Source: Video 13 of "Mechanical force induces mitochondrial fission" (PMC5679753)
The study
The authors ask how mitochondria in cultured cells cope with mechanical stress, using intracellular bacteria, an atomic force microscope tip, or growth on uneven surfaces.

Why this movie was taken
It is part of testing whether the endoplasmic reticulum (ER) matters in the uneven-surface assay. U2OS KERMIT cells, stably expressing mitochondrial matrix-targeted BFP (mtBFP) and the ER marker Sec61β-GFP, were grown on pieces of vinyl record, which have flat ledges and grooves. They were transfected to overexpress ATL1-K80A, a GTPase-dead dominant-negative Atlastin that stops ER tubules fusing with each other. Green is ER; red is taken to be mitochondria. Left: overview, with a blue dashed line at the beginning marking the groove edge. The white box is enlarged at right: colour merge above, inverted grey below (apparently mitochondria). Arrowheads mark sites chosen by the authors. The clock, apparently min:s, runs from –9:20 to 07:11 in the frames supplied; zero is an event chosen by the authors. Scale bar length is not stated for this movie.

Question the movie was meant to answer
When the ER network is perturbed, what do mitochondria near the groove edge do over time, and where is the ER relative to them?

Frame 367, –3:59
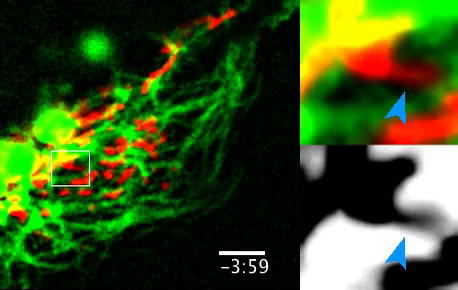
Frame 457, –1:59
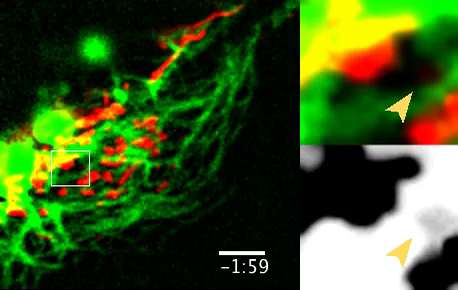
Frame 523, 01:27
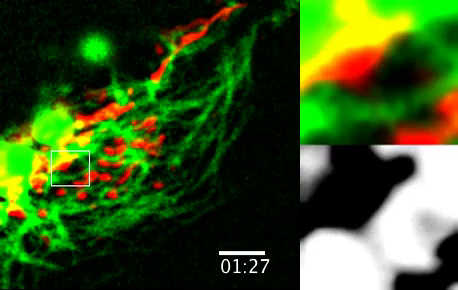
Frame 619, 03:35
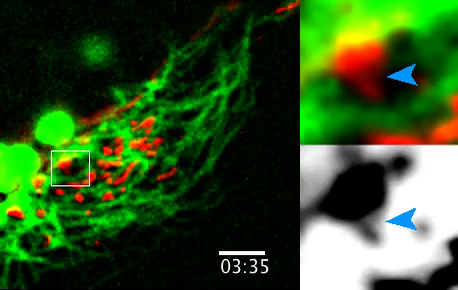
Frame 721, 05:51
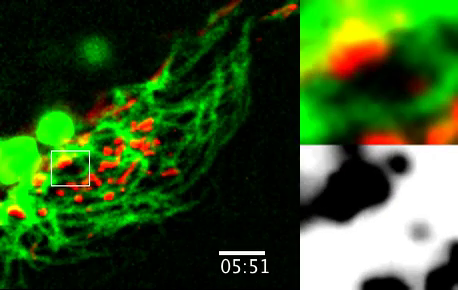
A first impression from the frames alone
Both probable divisions shed a small piece from a projection at an ER-poor site, resembling the peripheral type of fission. Frames: the arm's link is present at –1:43 and gone at –1:51. The bud is linked at 04:31 and a separate piece lies across a gap at 04:39. Each time a small, weaker mtBFP piece leaves a large body, and Sec61β-GFP is nearby but does not visibly cross the break. Established: in other cells, fission near a mitochondrial tip has been reported as distinct from midzone fission, with little ER or actin involvement and with lysosome contact and Fis1 (Kleele et al., Nature 2021). Inference: the missing ER may reflect this fission class, not ATL1-K80A or force replacing ER. It could confound the ER comparison if edge strain favours shedding from projections. A thin or out-of-plane ER tubule, and focus changes, remain alternatives.

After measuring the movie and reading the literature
Small pieces detach; "tip fission" class unproven
In one cell, two small pieces separate from one large mitochondrion inside a gap in the ER network that was already there, and the movie cannot show whether these were end-type divisions or the breaking of stretched thin links.

What is missing comes first. The proposed class needs the parent's length, a marker for Fis1 or lysosomes, and ER in depth. None is available, so the class cannot be tested here. An optical-overlap control for my own bridge reading was not run.

What is seen: in one mitochondrion of one cell, 2 of 2 annotated separations occur in the matrix channel. The arm's base, weaker over its last minute, is lost in one 8 s step at frame 451 and stays lost. The underside bud separates at frame 667. Each piece is near the optical limit and roughly one twentieth of the saturated parent area inside the box. Sec61beta-GFP is near zero at both necks.

Two corrections to the first reader. The second bud looked weak partly because focus or projected depth changed at frame 619. And ER is missing from the whole arm's surroundings, not only the breaks: the hole is present in 18 of 18 sampled frames, although it grew before event 1. Wherever a mitochondrion breaks inside such a hole, the break will look ER-poor, so ER absence does not identify a fission class. The authors report that ATL1-K80A enlarges ER-free cytoplasm. One cyto-ATL2 division, caused by Shigella, is ER-poor along a tubule rather than at a tip.

Peripheral fission requires a daughter of at most 25% of parent length; here the parent is clipped and leaves the box. In event 1, before about frame 235, the arm joined a second mitochondrion in projection, so it may have been a bridge. Blur could mimic this, and event 2 shows no bridge, so a true projection remains possible there. Fate is ambiguous: signal at piece 1's position lasts 440 s, while piece 2 touches, joins or leaves focus.

The nearest outside paper opened describes force-induced tail-autotomy, similar in shape. But it found ER at 82.4% of sites, which counts against equating it with these ER-dark necks. Tension is my inference, at 45%.

The ER-poor break is already reported and plotted in Fig 4C. Small-bead release appears in about 1-2 of 10 wild-type Fig 3E panels and other movies have mixed geometry, so shedding is not the rule. What remains is a sensible but untested suggestion to sort edge divisions by position. The matrix marker cannot prove outer-membrane scission, and processed, clipped images may hide a thin ER tubule.

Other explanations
1. Peripheral (Fis1/lysosome) fission. For: small pieces, ER-dark necks in 2 of 2, event 2 shows no bridge and could be a true projection, piece 1 may stay unfused. Against or untested: parent length unresolved so the 25% rule cannot be applied; ER absence is regional; piece 2 may join its neighbours; Fis1, lysosomes, potential not imaged. About 20%.
2. Matrix-free neck with intact outer membrane in at least one event: such necks are in Fig 5G/Video 18 under high MFF and DRP1 shRNA (legend text). Against: piece 2 moves off. Untestable with matrix BFP. About 20%.
3. Focus or overlap artefact. For: focus/depth jump at 619. Against: neither break coincides with it; break 1 lasts. About 15%.
Cross-cutting: a thin ER tubule lost to background subtraction, denoising or display clipping.

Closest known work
Nearest: PMC5679753 (opened, source): same events and ER-free claim; no position classing. PMC10998583 (passages opened), force-induced tail-autotomy: thin tail from a bulky body breaking at the junction or within the tubule, force-driven, DRP1/MFF; differs by optogenetic pulling in COS-7 and ER at 82.4% of sites (37.9% expected). PMC13486221 (passages opened): Fis1 peripheral fission in N2a and the <=25% daughter-length rule; no force or ER mutant. Kleele 2021 was not found by search and not opened; used second-hand. Left as new: only the untested suggestion that edge divisions be sorted by position before comparing ER; no new event or mechanism.

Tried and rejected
Flicker as cause of break 1: rejected (0 of 64 dropouts before). Refocus at 619 as cause of break 2: rejected, break is at 667. ER gap opening at the moment of fission: not seen, though the gap grew earlier. Event 2 as a bridge: not supported. Steady fading of piece 1: not seen. A check tracking of piece 1 often locked onto the lower mitochondrion (141,94); those rows discarded. Not run: an optical-overlap control for the early bridge, and daughter-size measurement in Videos 10 and 12 (call budget used). Cannot be run here: parent length, volumetric ER, outer membrane, Fis1, lysosome, potential, DRP1 or MFF imaging.

